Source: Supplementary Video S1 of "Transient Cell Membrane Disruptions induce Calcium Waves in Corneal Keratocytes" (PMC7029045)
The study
The authors use a multiphoton laser to make a small, transient tear in the plasma membrane of a single corneal stromal cell (keratocyte), in human or mouse cultures or in human corneal tissue, and record intracellular calcium in the cells in view under different media and drugs.

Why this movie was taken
It is the calcium-containing control for tests of where the calcium comes from. Primary human corneal stromal cells in culture, in K-SFM medium plus 1 mM calcium, no drug. Green is Cal-520-AM, a calcium indicator dye that is brighter when calcium rises. The red circle marks the laser target on the wounded (source) cell; the targeted region was 9 µm across, hit with a single 820 nm pulse at full power. Single panel, 20x objective, one scan per second, 50 scans (about 50 s). No clock or scale bar is visible; the exact frame of the pulse is not stated. The grey and green strip at the left edge is not explained.

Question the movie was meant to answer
With calcium in the medium, does the calcium signal change in the targeted cell or in other cells after the laser pulse, and if so where and when?

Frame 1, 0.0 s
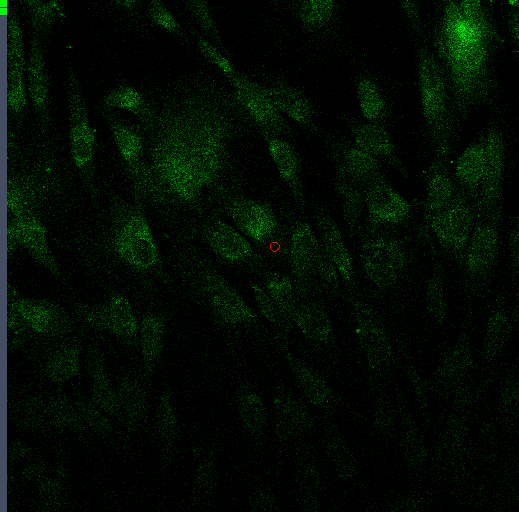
These corneal stromal cells are holding their cytosolic calcium low, and nothing in this frame suggests that the membrane has been torn yet. Cal-520 is dim in most cells, and those around the target are no brighter than cells farther away. In general, pumps in the plasma membrane and endoplasmic reticulum keep cytosolic calcium near 100 nM, against 1 mM in this medium, so even a small tear should let calcium pour down a roughly ten-thousand-fold gradient. That influx normally triggers membrane resealing, and it can also release calcium from internal stores.

The cells lie close together as spindles and broader, flattened bodies, many roughly aligned, so a wounded cell could alert its neighbours through gap junctions or through released messengers such as ATP. The experiment asks whether one tear raises calcium only in the source cell or in others too. The laser target sits just beyond the bright body of one cell, probably over its thin, weakly stained edge.

Baseline signal differs between cells, and one distant cell is much brighter. It may have higher calcium, but more dye or a thicker, rounder body would look the same, so each cell is best compared with its own baseline.

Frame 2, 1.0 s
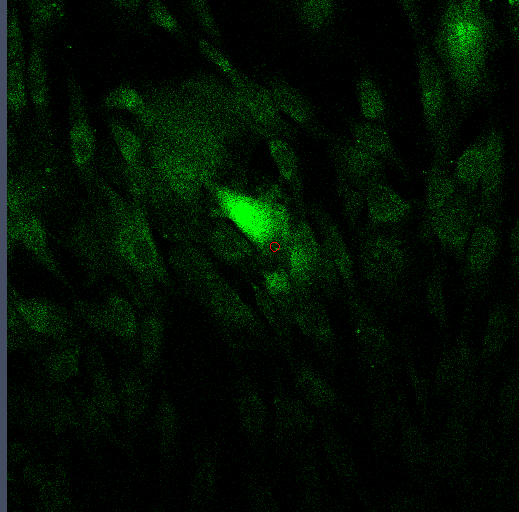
The tear has evidently been made, and calcium has flooded the source cell: within one scan the body beside the target goes from dim to saturating Cal-520 signal, and a bright speck, probably photodamaged material, appears inside the target. Influx down the steep gradient is the likeliest start. If the target circle is drawn to scale, the signal already fills some 70 µm of cell. Buffered calcium diffuses at only about 40 µm²/s in cytosolic extract (PMC9941478), or roughly 10 µm in a second, so store release or a wider breach probably helps, though this frame cannot separate them.

Two cells on the far side of the target, one beside it and one below, rise two- to threefold, so a signal has already left the source cell. The cell flanking the source body barely changes, so proximity alone does not decide who responds. On the source side, thin processes of several cells, out to almost 200 µm, also about double, while cells well beyond the target on its other side hold steady. This faint rise is probably real and looks too fast for diffusing ATP; gap-junction or electrical coupling is a guess.

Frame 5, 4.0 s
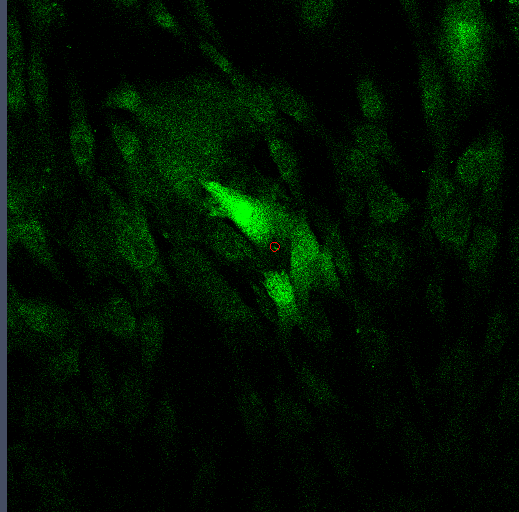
The calcium response is now clearly multicellular, spreading outward on the far side of the target while the source cell begins to pass its peak. The cell below the target brightens scan by scan, first at its near end and then along its tapering body. The cell beside the target also fills in over this interval, and by 3 s a narrower cell beyond it has joined. This gradual rise, nearest cells first, fits a messenger arriving from the wound and probably releasing stored calcium through IP3, though entry through channels is possible. Either released ATP or gap junctions could carry it. The cell flanking the source body stays near baseline, so it may lack the coupling or receptors.

In the source cell, the saturated core shrinks and the side near the target dims, while the tip farthest from it brightens. Calcium is probably still spreading inside as resealing and pumps take over near the tear, although dye leaking out could also dim that side.

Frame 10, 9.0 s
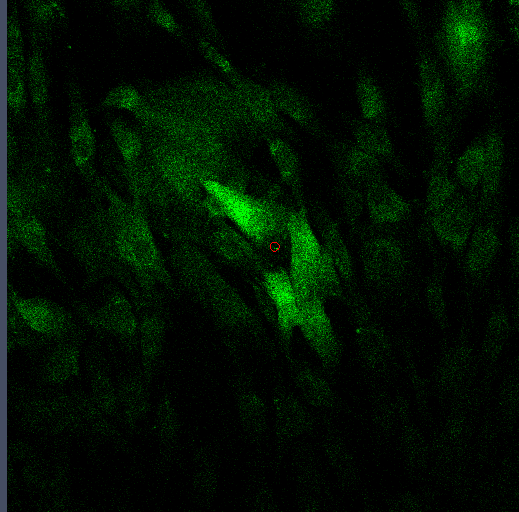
The wound response now reaches a further cell beyond the first responders, while the source cell slowly recovers. The cell beside the target brightens along its own body. A separate-looking body past its tapering end, divided from it by a dim gap, lights up between 5 and 6 s, then fills toward its far tip by about 8–9 s. Its signal appears first where it meets the tail of the cell below the target, so the signal may have passed there, perhaps by gap junctions. If the target circle is drawn to scale, it crosses this body at roughly 10–15 µm/s. Astrocyte calcium waves in culture spread at about 9–23 µm/s (PMC5640625), so store release through IP3 receptors is plausible, though channel entry remains possible.

The source cell's saturated core shrinks but its body remains bright, having lost about half its excess signal by 9 s, so clearance lags well behind the initial entry. The narrower cell beyond the target is already past its small peak. A distant cell toward the lower left, more than 200 µm away, also rises from about 7 s while cells beside it stay dim and a broad, tapering cell on the way rises only slightly. Diffusing ATP, unseen coupling or unrelated spontaneous activity could explain it. The flanking cell still does not respond.

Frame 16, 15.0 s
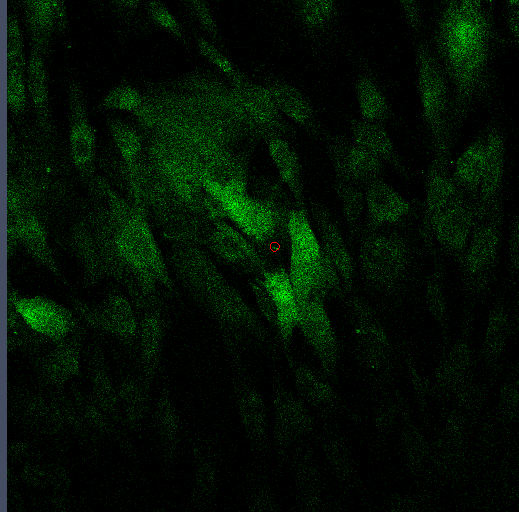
The wounded cell is now steadily clearing calcium while its neighbours recover at different rates and new cells start to respond, so the wound is followed by separate, staggered transients. The source body fades scan by scan and its bright core evens out, yet it stays above its starting level. This fits a closed or much smaller tear, with pumps returning calcium to the endoplasmic reticulum and the medium, though dye loss could add to the dimming.

The body past the tapering end of the cell beside the target is already recovering, while that cell stays near its peak; this suits two cells with their own clearance rates. The cell below the target declines only slightly, so its release or entry still nearly matches removal.

The distant cell toward the lower left climbs to about three times its starting level by 15 s. A cell at the edge of the field, about 300 µm away on the source side, also begins to rise from about 11–12 s. Closer to the wound, a thin spindle between the source body and the flanking cell brightens slowly at its end farthest from the target. The farther cells thus move ahead of some nearer ones, which argues against a simple outward wave; sensitivity to ATP or spontaneous activity remains possible. The flanking cell's nucleus-bearing part shows no clear response.

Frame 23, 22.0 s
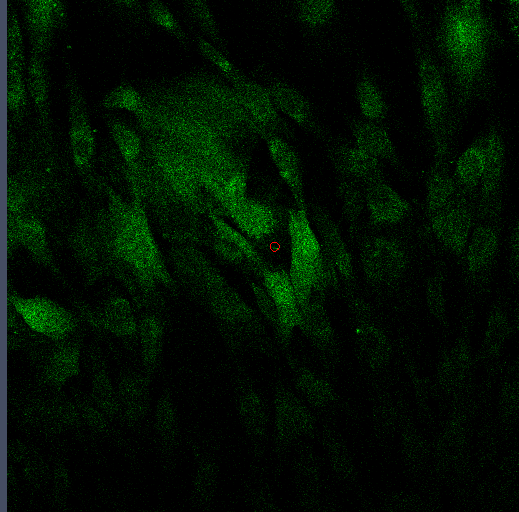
Calcium signalling is still recruiting cells while the wounded cell and its first responders recover. The source body keeps fading; a smooth decline with 1 mM calcium still outside argues that the tear is no longer a major leak and that pumps outpace entry.

The body past the tapering end of the cell beside the target falls close to its starting level, while that cell itself stays bright, and the cell below the target now dims clearly. The distant cell toward the lower left peaks near 16 s and begins to decline, later than the source, in keeping with its later start, as the cell touching it begins a slow rise. The field-edge cell on the source side peaks at about 18–20 s.

Nearer the wound, a broad, tapering cell between the source and the lower-left pair rises steadily until its dark nuclear outline is lost in the signal, and the thin spindle beside the source keeps brightening. The flanking cell's nucleus-bearing part stays near baseline. A small patch between the source's far tip and the broad cell also brightens; it could be an edge of either cell. The wave is thus a set of delayed, individual responses, with onset times that probably reflect each cell's coupling or receptor sensitivity rather than distance alone.

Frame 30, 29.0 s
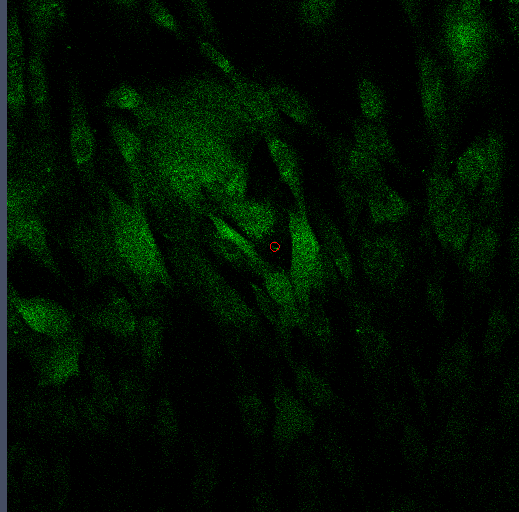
Calcium signalling has not stopped: several late cells reach their peaks while the first responders recover. The thin spindle between the source body and the flanking cell brightens faster from about 22–24 s, while the flanking cell's rounder, nucleus-bearing part stays dim; it is probably a separate spindle cell whose slow rise began several seconds earlier. Its closeness to the wound makes simple travel time a poor explanation; weaker receptor sensitivity or slow IP3 build-up could delay it.

The broad, tapering cell on the way to the lower-left pair reaches its peak at about 24–26 s and then turns down. In the lower left, the cell touching the distant responder keeps brightening, up to about twice its starting level by 29 s, as that responder dims. This staggered pair could reflect local gap-junction relay or fresh ATP release, though independent timing is possible. A faint cell well below the target, more than 150 µm from it, also roughly doubles between about 22 and 26 s.

The cell below the target loses much of its signal, and the one beside it fades more slowly. The source body keeps dimming, with no renewed influx, while the patch between its far tip and the broad cell stays bright.

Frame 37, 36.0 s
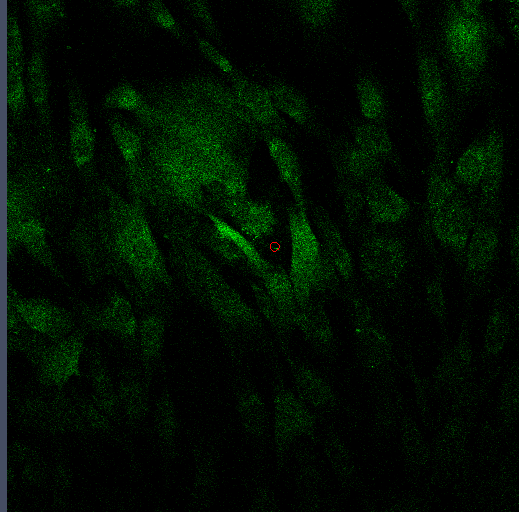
Recovery now dominates, but the late responder next to the wounded cell is still signalling. The thin spindle between the source body and the flanking cell keeps brightening along its length, by roughly a fifth or more, while the flanking cell's nucleus-bearing part remains dim. Continued store release or calcium entry must therefore exceed removal in this spindle, though the movie cannot say which.

The first responder below the target fades further, and the one beside it declines more slowly. In the lower left, the distant responder loses most of its excess signal and its touching partner dims after it, completing a staggered pair.

The broad, tapering cell between the source and that pair also fades steadily until its nuclear outline shows again. Because it peaked after the more distant responder, it is unlikely to have passed a strong calcium rise outward to it; a weak early signal or a messenger that skipped it remains possible. The source body keeps dimming gradually, with no renewed influx, in keeping with a resealed membrane.

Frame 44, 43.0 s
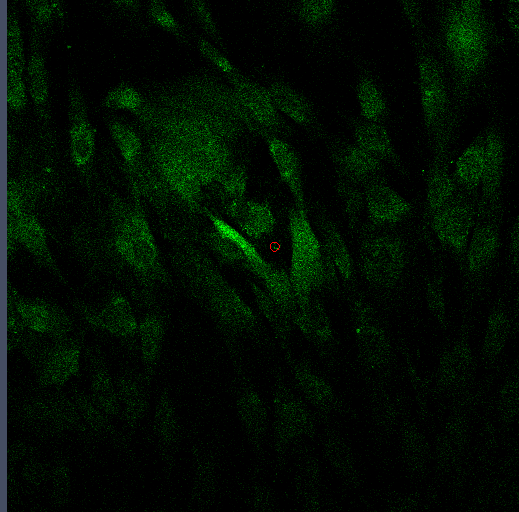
Most of the field is returning to rest, leaving the thin spindle beside the wounded cell as the clearest active responder. Its Cal-520 signal keeps rising, by about a tenth in this interval, roughly half a minute after it began to brighten slowly. Calcium entry or repeated store release is therefore still slightly ahead of removal. Store-operated entry could sustain it with 1 mM calcium outside, but a control movie alone cannot test that.

The source body has dimmed to about its starting level, and the part linking it toward the broad cell fades more, leaving a rounder patch near the target. That linking part was dim before the wound too, so this may be simple recovery of a thin process; dye loss or slight contraction could add to it. There is no second influx to suggest that the tear has reopened. The cell beside the target declines slowly, and the lower-left pair continues to fade, its second member losing most of its remaining excess. No new cell clearly joins, so recruitment appears to have paused or ended here.

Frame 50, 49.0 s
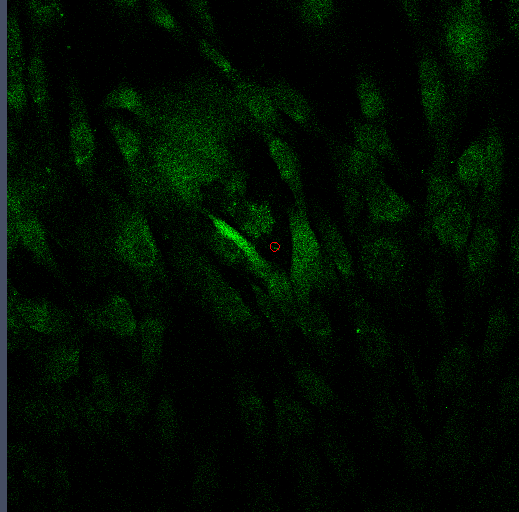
The culture is close to rest but not uniformly recovered. The thin spindle beside the wounded cell is still gaining signal, by about a tenth since 43 s, and the rise extends toward its end nearer the target, so calcium delivery still exceeds removal there more than 30 s after its slow onset. Its response outlasts the recording, leaving its full duration unknown.

The source body stays near its starting level and looks grainier, with no second influx. This fits a resealed membrane and completed or nearly completed calcium clearance, while the grains could be dye or calcium held in organelles. Dye loss may still contribute, so low signal alone does not prove full recovery. The cell beside the target declines little and remains well above its starting level, the lower-left pair dims slightly further, and no new cell clearly joins. Unresponsive cells across the field have kept a steady signal, so bleaching explains little of these recoveries. The very bright distant cell has lost about half its signal gradually since the first scan, perhaps recovering from an earlier rise of its own, or bleaching.

With calcium in the medium, then, the wounded cell responds within one scan, selected neighbours follow within seconds, and others join over the next 20 s or so. Comparison with low-calcium medium and drugs is needed to separate entry from store release, and ATP from gap-junction signalling.

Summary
Corneal stromal cells keep cytosolic calcium low, so a membrane tear lets calcium rush in, and the wounded cell can then alert others. At 0 s the Cal-520 signal was mostly low. By 1 s the cell body beside the target was saturated, so the pulse probably fell between these scans. Two neighbours across the target had risen two- to threefold by 1 s, and thin cell processes on the source side had faintly doubled. By 3–4 s a narrower cell had joined, and at 5–6 s a body beyond the first neighbours, probably another cell, lit up. A distant lower-left cell rose from about 7 s and peaked near 16 s; the cell touching it peaked near 29 s. A field-edge cell peaked at 18–20 s, and a broad, tapering cell nearer the wound only at 24–26 s. The source cell dimmed without a second influx, reaching its starting level by about 43 s, which fits resealing and calcium pumping, although dye loss could contribute. A thin spindle beside it rose slowly, faster from 22–24 s, and was still rising at 49 s. ATP, gap junctions, calcium entry and store release all remain possible contributors.

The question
Yes. With calcium in the medium, the signal rises in the presumed targeted cell and in selected other cells. The source cell responds first and most strongly, between 0 and 1 s. Neighbours beside and below the target rise from 1 s and are clear at 4 s; the lower-left cell is bright at 22 s, and the late spindle at 36 and 49 s. Nearness does not predict response, since the flanking cell's nucleus-bearing part stays dim and some distant cells peak before nearer ones.

The movie answers where and when clearly for the early responders, but only partly for the late ones, which could be spontaneous without an unwounded control. In the companion movie without added calcium (Video S2), the response stayed within the source and a few nearby cells, with no distant transients; this is one recording of another field. The target lies over a dim edge, so the source cell's identity is inferred. The calcium's origin is not resolved.

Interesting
1. The spindle beside the source rises slowly and is still climbing at the end, while other responders decay. It may have low receptor sensitivity or strong store-operated entry. I am confident of the delay, but not of the cause. Apyrase, a gap-junction blocker, a store-operated channel inhibitor and longer recordings would test this.

2. The distant lower-left cell and its partner respond in sequence, and the first peaks before the tapering cell on the way, suggesting a local relay or renewed ATP release rather than one outward wave. The order is fairly certain, but its link to the wound is not. Pre-wound recordings would measure spontaneous activity; medium flow should bias ATP spread, and dye transfer would reveal coupling.

3. Within one scan, thin processes up to almost 200 µm away on the source side about double in signal, then slowly return toward rest, while cells farther off on the other side stay level. That looks too fast for diffusing ATP. The rise is fairly certain, its cause is not: coupling through gap junctions or membrane voltage are guesses. Faster imaging with a calcium-insensitive dye and a voltage dye would test this.

